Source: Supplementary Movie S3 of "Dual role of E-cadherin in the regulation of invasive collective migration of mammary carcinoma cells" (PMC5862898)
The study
The authors film cultured 4T1 cells, a metastatic mouse mammary carcinoma line, to examine how the cells move and how they are connected to their neighbours, and they test what the adhesion protein E-cadherin does in this, in culture and in mice.

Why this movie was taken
It is part of the basic description of untreated 4T1 cells, with no knockdown or drug. Cells were grown for 24 h on a dish coated with 10 µg/ml fibronectin, then filmed by phase contrast with a 10x/0.3NA objective. There is one panel and no fluorescent marker; grey levels show cell shape, and bright rims are optical halos. The authors use "tether" for a thin membrane extension linking neighbouring cells. Coloured text and an arrow are added in some frames. One frame every 5 min, 0 to 165 min on the printed clock. Scale bar 10 µm.

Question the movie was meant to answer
How do individual cells move relative to their neighbours over time, and what happens to the thin connections and the cell edges as they do?

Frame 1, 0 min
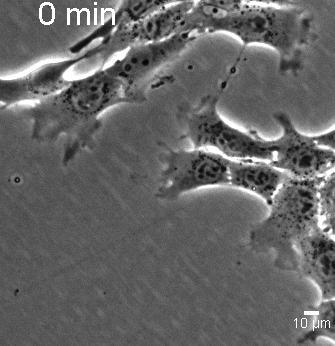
These 4T1 carcinoma cells are crawling on fibronectin as loose chains and clusters, each cell balancing pull on the substrate against pull on its neighbours. In crawling cells generally, actin polymerisation pushes out a thin lamellipodium, integrins grip the fibronectin, and myosin contraction draws the body and rear forward. 4T1 cells are known to keep E-cadherin yet to have dynamic, unstable junctions (PMC11391819). Phase contrast shows neither E-cadherin nor force, so adhesion must be inferred from how the cells behave.

At the start, cells facing open substrate are polarised outward: the outer cell of the central pair, the outer cell of the upper-left chain and the lower cell beneath the central cluster all spread thin, ragged lamellae away from their neighbours. Between these protrusions the free edges bow inward as smooth, halo-rimmed arcs, probably contractile cortex strung between adhesion sites. Contacts are incomplete; the central pair meets at a punctate seam, and slits separate other neighbours.

One tether, roughly 35 µm long and carrying bead-like swellings, spans the gap between the upper group and the central cluster. It is drawn straight and its upper end sits at a cusp in the cell margin, suggesting tension. It could be a retraction remnant of an earlier contact, or an extension that reached across; this frame alone cannot say which.

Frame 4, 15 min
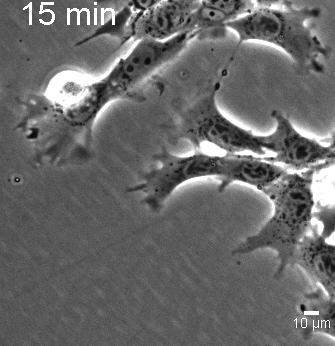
The upper-left chain shows how a cell can give up most of its hold on the substrate yet stay beside its neighbour. By 5 min the long cell reaching out of the field has released its outer end and become a smooth refractile ball against the adjacent cell, where it stays round at 15 min with a dark granular clump inside. A sphere held this steadily fits mitotic rounding, in which cells weaken matrix adhesion while strengthening adhesion to neighbours (PMC10104879); collapse after adhesion failure could look the same at first. A second cell, beside the central cluster and cut off by the field edge, also turns refractile by 10–15 min, so it has retracted, but whether it becomes a full sphere cannot be seen.

The supporting neighbour keeps rebuilding its ragged front and advances outward, consistent with ongoing actin turnover. The outer cell of the central pair also advances, lengthening the pair; their punctate seam fades but they do not separate, while the slit above them widens. The lower cell beneath the cluster loses most of its broad lamella, leaving pointed attachments joined by concave edges, as expected when contraction outpaces protrusion.

The tether holds at nearly constant length. Its beads and both ends shift in the same direction, so the linked cells are carrying it along rather than pulling it apart.

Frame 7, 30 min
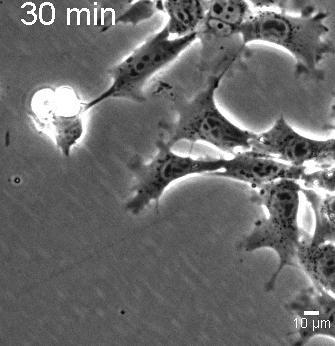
The rounded cell at the outer end of the upper-left chain is dividing: it stays a single sphere through 20 min, is pinched into two lobes by 25 min, and forms two refractile daughters by 30 min. Its loss of spread shape was therefore mitotic rounding, and it went through division beside its neighbour. An actomyosin ring presumably drives the pinch.

The supporting neighbour keeps its ragged lamella until 25 min, then loses nearly all of it within 5 min, too fast for gradual retreat and probably contraction after adhesions released. Meanwhile its broad junction with the next cell inward narrows to a stalk about 25 µm long. Here a tether forms as bodies separate while a contact holds, although E-cadherin's role is untested.

The older tether persists but loses its large beads and its free length shortens modestly, as the tip of the cell at its lower end thickens along it and an upper lamella spreads alongside. In the central pair, a notch now opens the seam, and fine strands still cross the widening slit above.

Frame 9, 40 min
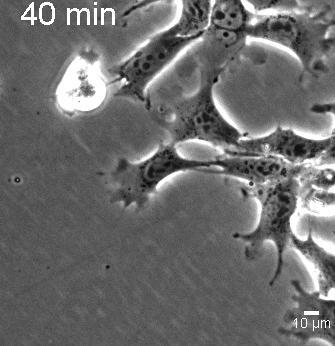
The central pair is being drawn into a tethered chain: the front cell crawls outward on a broad, ragged lamella while its follower hardly moves. Their nuclei move roughly 15 µm apart and the junction between them thins to a dark strand, which the authors mark at 35 min as a tether starting to lengthen. Leader traction presumably exceeds what the broad seam can resist, yet a contact holds, consistent with persistent adhesion (E-cadherin is not visible here).

The upper-left stalk does the opposite. The supporting neighbour, already without its lamella, rounds up against the two daughters by 35 min, and this poorly anchored trio is displaced about 15–20 µm toward the inner cell, mostly within 5 min. The stalk shortens and thins but stays attached, suggesting it carries tension, though residual substrate adhesions could also steer the recoil. By 40 min a small ruffle marks re-spreading.

The older tether persists alongside a lamella from the upper group. The cell below retracts further into thin processes.

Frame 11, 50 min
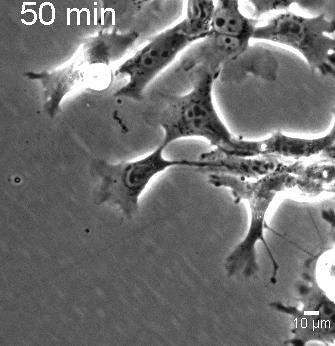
The central front cell keeps hauling on its tether. Its nucleus advances about 14 µm while the follower's barely moves, so the connection draws out to a strand roughly 30 µm long. It stays straight and unbroken, which suggests tension. The cell's spiky front smooths into a thin, broad lamella, and a second attachment to the cell above also holds.

To the right, a spread cell rounds up between 40 and 45 min, leaving a straight thread of about 30 µm to the lower cell and a second, fainter one to a cell above it. Here the tethers appear because the cell rounds, not because it crawls away; mitotic entry is possible but unproven. By 50 min the thread to the lower cell reaches about 40 µm as the ball and its anchorage move apart.

The lower cell's body shifts toward the cluster, thinning its middle to a stalk, yet one process at its outer end flares into a fan-shaped lamella, showing that protrusion can restart locally.

The upper-left trio closes onto the inner cell, eliminating the visible stalk. By 45 min it sends out processes in several directions and by 50 min partly flattens, consistent with integrin adhesions re-forming after division, though one sphere remains.

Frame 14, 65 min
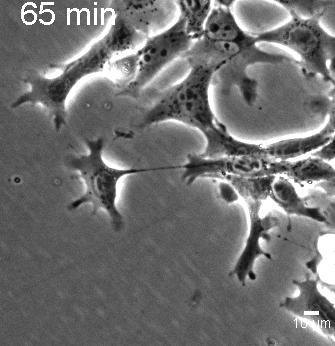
The front cell's two tethers meet different fates as it crawls outward. The one to the cell above thins to a straight strand by 60 min and is gone by 65 min; whether it snapped or let go at one end falls between frames. The follower tether survives, even though the front cell's nucleus advances 20 µm or slightly more. Its thin part stays near 30–36 µm because the follower now comes after it: its nucleus moves about 10 µm in the same direction and its tip flares along the strand into a spiky front aimed at the leader. The follower could be hauled by the tether or crawling on its own traction; the fresh protrusion favours some active crawling.

The leader's lamella splits into separate pointed arms and its advance slows, probably as competing protrusions pull in different directions.

The rounded cell to the right becomes two refractile lobes by 65 min, supporting mitosis as the cause of its rounding. The upper-left sphere flattens as its neighbour elongates outward, while the lower cell's fan collapses, showing how briefly local protrusion can last.

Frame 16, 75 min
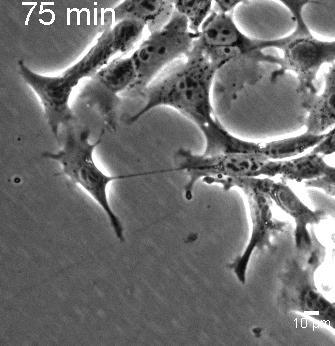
The leader is turning from open substrate toward the upper-left chain, where new contacts may be forming. Its competing side arms largely withdraw, leaving a smooth concave flank, a long tail and one dominant lamella. The elongated upper-left cell extends a process that meets this lamella by 75 min, but touching edges alone do not prove a junction.

The last upper-left sphere has flattened by 70 min, then sends a thin lamella into the same gap, consistent with adhesion and protrusion recovering after division. Mutual guidance is possible; chance convergence would look similar.

The follower no longer keeps pace. The leader's nucleus advances about 11 µm while the follower's tip stalls, so their tether lengthens from about 35 to 45–50 µm and its thick base narrows, suggesting cell material is being drawn into a strand under tension. The follower's front splits into an upper lobe and a bulb-tipped side process.

Beside the dividing cell, the thread to the lower cell disappears by 75 min, while a neighbour spreads a broad lamella.

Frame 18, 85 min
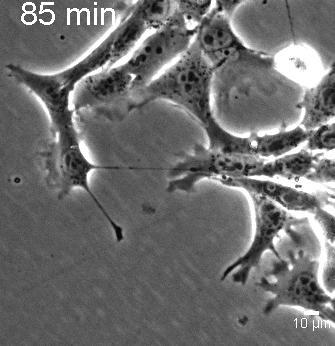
The leader has joined the upper-left chain while still tethered to its follower. Its nucleus moves about 15 µm, and its front and the elongated cell's process merge into a continuous bridge by 85 min, supporting the contact suspected earlier; whether E-cadherin is engaged is not visible. The second chain cell's lamella instead folds back from the leader toward its inner neighbour.

Behind the leader, the tail tip stays put while its shaft thins to a thread with a swollen end: a retraction fibre still gripping fibronectin. It resembles a tether, but its far end meets no cell.

The follower resumes protruding, replacing its small processes with a ragged fan flanking the tether, which remains unbroken at about 50 µm.

Beside the upper gap, a spread cell balls up by 85 min, leaving a straight thread to a neighbour. Mitotic entry is likely given the earlier division, but unproven. The refractile pair to the right is no longer visible, through re-spreading or movement out of view.

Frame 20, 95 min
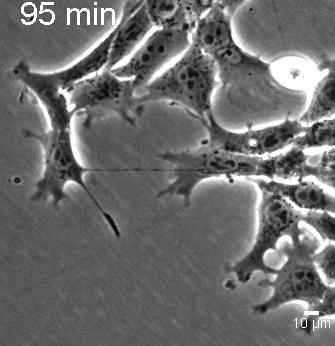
The leader is re-polarising outward while it stays joined to the chain and tethered to its follower. A faint outer lamella becomes several stubby arms and its nucleus shifts about 7 µm outward, suggesting these contacts constrain crawling without preventing it. A thin, flecked line now crosses its bridge to the chain, so leader and chain meet at a boundary between separate cells rather than having merged. A similar seam crosses the elongated upper-left profile, so this is at least two cells in line. Behind the leader, the retraction fibre's tip stays anchored while the swelling stretches toward the cell, probably as membrane and cytoplasm are drawn back under tension.

The follower's fan splits into pointed lobes that advance about 8 µm on either side of the tether, and its nucleus moves about 5 µm the same way, so the two nuclei stay roughly 105 µm apart. The strand can now be traced across the fan almost to the nucleus, so protrusion can overtake the tether rather than start from its end.

The lower cell and its neighbour extend processes across their gap, meeting by 90 min and enclosing rounded openings by 95 min. New contacts are likely forming, though overlapping lamellae could look the same.

The ball beside the upper gap becomes oval and its upward thread fades; no division is visible yet.

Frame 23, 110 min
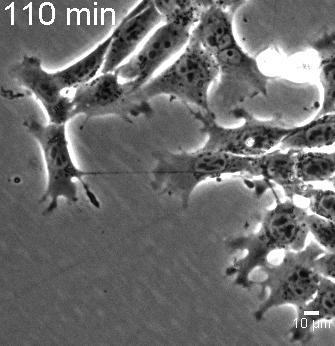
The leader and its follower have stopped separating and are just starting to close. The leader's nucleus moves only about 3 µm while the follower's advances about 8 µm, so their separation eases from about 107 to 102 µm. Their tether, which the authors call maximal at 105 min, is still straight and unbroken at 110 min. The follower's pointed lobes fold and re-extend, then fill in by 110 min as one thin lamella around the strand, so less of it is exposed although it can still be traced nearly to the nucleus. Probably branched actin growth spans the gap between the lobes.

The leader's retraction fibre, by contrast, lets go. Its tip holds until 100 min, then recoils roughly 20 µm, fastest by 105 min, as expected when the last substrate adhesions fail under tension.

Beneath the central cluster, the lower cell moves about 10 µm away, leaving a new dark strand of nearly 20 µm between them; again a tether appears as bodies part.

The ball beside the upper gap divides between 100 and 105 min, confirming mitosis. Below it, small protrusions and a thin lamella from opposite sides approach each other across the gap and seem to meet at one place, though a stable junction is unproven.

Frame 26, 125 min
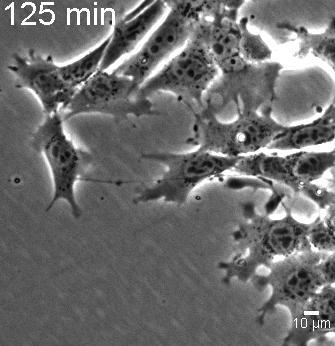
The leader is beginning to protrude back toward the follower it has been towing. By 120 min a thin lamella emerges on its tether-facing flank, which the authors describe as lamellipodia toward its anchor cell; by 125 min only a small faint flap remains. Local actin assembly has probably been redirected, and tether tension could guide it, but contact with the chain could also bias polarity.

The follower makes most of the approach: its nucleus advances about 7 µm while the leader's shifts about 3 µm, leaving them still about 90 µm apart. Its single lamella splits again into two arms flanking the strand, and at 120 min it also sends a dark process right beside the strand that is gone by 125 min. At 115 min the tether's base on the leader is drawn into a cone; this withdraws by 120 min, leaving a bead that lies farther along the strand at 125 min. The slight bend there suggests falling tension, though the connection holds. The strand between the lower cell and the cluster also persists, lengthening to almost 30 µm.

At the upper gap, a lamella spreads right across beneath the dividing cell, splitting the space into small holes on one side and one opening roughly 40 µm across on the other. One daughter flattens; its sister stays rounded.

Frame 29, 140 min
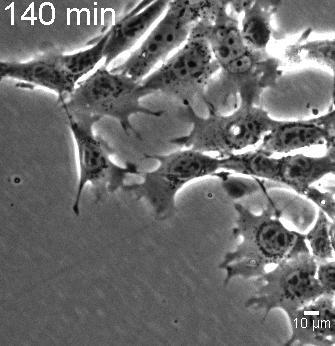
The leader has reversed and rejoined the follower it had been towing, with protrusion coming before body movement. By 130 min it rebuilds a broad process along the tether's base while its nucleus moves only 2–3 µm. At 135 min this process meets the follower's arm, and in the same frame the nucleus has already come about 10 µm; it has covered about 20 µm by 140 min. The follower advances about 9 µm. Protrusion thus leads the body by at least one frame, but whether contact or body movement came first falls between frames. The strand is replaced by a broad bridge with small openings, so the lamellae probably grew over or absorbed it. The leader most likely crawled back behind its own actin protrusion rather than simply snapping back, though tension in the new contact may have helped haul the body.

The leader's attachment to the upper-left chain pays for the reversal: its thick neck draws out into a roughly 20 µm strand, a new tether made by the same process. A seam visible by 130 min sets off the outermost chain cell, which stretches outward. The second chain cell spreads a lamella beside the new strand.

At the upper gap, the lamellar sheet narrows as the larger opening eats into its side, so this contact is being lost there while the rest of the sheet still spans the gap.

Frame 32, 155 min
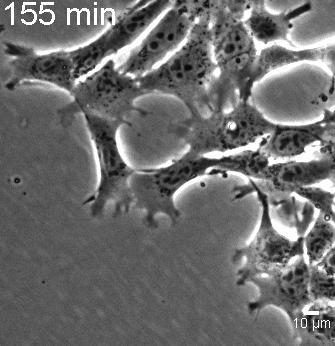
The reunited leader and follower consolidate the connection that began as a tether. The openings in their bridge shrink to slits by 150 min and it becomes a nearly continuous broad contact; both nuclei shift about 10 µm, the leader's further inward and the follower's toward it, leaving them about 45 µm apart. The pair then protrudes outward along its lower margin in short, ragged lobes, while the leader's old tail shrinks to a stub. On the inner side, their free edges draw into one smooth arc, probably contractile cortex spanning both cells. At the leader's other end, lamellae spread around the new strand and rebuild a broad link with the chain, so moving back has not cost it that contact.

The lower cell shows the reverse. Its lamella collapses around the strand to the central cluster, leaving a thicker tapered neck, while new processes fill the opening beside it.

The outermost chain cell retracts its outer end into two pointed feet. At the upper gap the small holes partly fill in, but the large opening keeps widening and leaves the sheet as a narrower band, so the same contact gains on one side and loses on the other. By 150 min the dividing cell's last rounded daughter has also flattened alongside it, probably as its substrate adhesions re-form.

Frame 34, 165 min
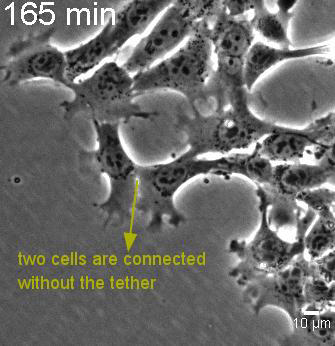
The leader and follower have replaced their tether with a broad cell–cell contact, which the authors mark at 165 min. Bright flecks along the seam by 160 min suggest separate cells meeting at a patchy junction rather than fusing; E-cadherin could hold it but is not visible. Their nuclei barely shift, so the pair has stopped travelling, yet both keep remodelling their margins. The leader's smooth outer arc gives way by 165 min to a thin mid-flank lamella between two smaller arcs, so actin protrusion probably overcomes cortical tension locally. The chain cell it contacts extends a ragged process outward alongside it.

The outermost chain cell replaces its pointed feet with a broad front. Beside the upper gap, what is probably the second daughter of the recent division gathers into a thicker body trailing a long process, while the small holes in the adjoining sheet nearly close and the large opening stays. The lower cell stays linked by its neck as side processes withdraw and its free edge bunches into knobs. Contacts thus outlast the protrusions around them.

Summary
These 4T1 cells crawl by pushing out lamellae and hauling their bodies forward while staying linked to neighbours. Actin assembly, myosin contraction and integrin grip presumably drive this, but none is visible here. From 35 min a leader pulls away from its follower and their broad seam thins to a tether. Their nuclei, roughly 35 µm apart at the start, are about 105 µm apart by 85 min, joined by a straight strand with about 50 µm exposed. By then the leader has also joined the upper-left chain. Separation stays level until about 100 min, then falls as the leader stalls and the follower, which has been advancing since about 50 min, keeps coming. The leader protrudes back by 120 min, and its process meets the follower's arm at 135 min as its body begins to follow. A broad contact replaces the tether, consolidating from 150 min and persisting at 165 min with nuclei just under 40 µm apart. Elsewhere, cells round up, divide and re-spread, while lamellae and contacts form, collapse and re-form within minutes.

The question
The movie answers the descriptive question clearly for one pair and partly for the population. Neighbours separate without fully detaching: a broad junction draws out into a tether (0–40 min), which lengthens (40–85 min) and holds (to at least 125 min). Both cells then protrude along it and rejoin (130–165 min). Other tethers arise when a neighbour rounds up (45–50 min) or shifts away (the lower cell, from 110 min), and some are lost: the leader's strand to the cell above by 65 min, another thread by 75 min. Free edges alternate between ragged lamellae and smooth arcs. This movie does not show whether E-cadherin holds tethers, whether they carry force, or whether they steer the return. The authors' companion knockdown movie bears on the first: control cells form chains joined by tethers, and the authors report that E-cadherin-depleted cells do not, although depleted cells still trail long tails.

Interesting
First, the follower repeatedly protrudes on both sides of the tether (85–125 min), and the leader's process precedes its body's return by about 5 min. The strand may be a local polarity cue, but this is only a guess. In frog mesendoderm, pull on a rear cadherin contact favours protrusion at the opposite, forward side (PMC11360141). That fits the leader's outward crawl but not its return, which might need tension to fall, as the slight bend in the strand at 125 min hints. The leader's contact with the chain could also reorient it. Cutting the tether by laser while imaging Rac activity would test this.

Second, the leader's return draws its neck to the chain into a new strand of about 20 µm by 140 min, and lamellae then rebuild that link. Competing contacts may set direction in a tug-of-war. The sequence is clear but the force balance is a guess; traction microscopy with selective cutting would test it.

Third, dividing cells stay beside neighbours, some trailing threads, and the upper-left daughters re-spread within their chain (50–75 min). Retained contacts may preserve connectivity through mitosis; in other cultured cells, mitosis weakens matrix adhesion but strengthens adhesion to neighbours (PMC10104879). Division is well supported, continuous adhesion less so; imaging membrane, histone and E-cadherin labels together, with and without E-cadherin knockdown, would test it.

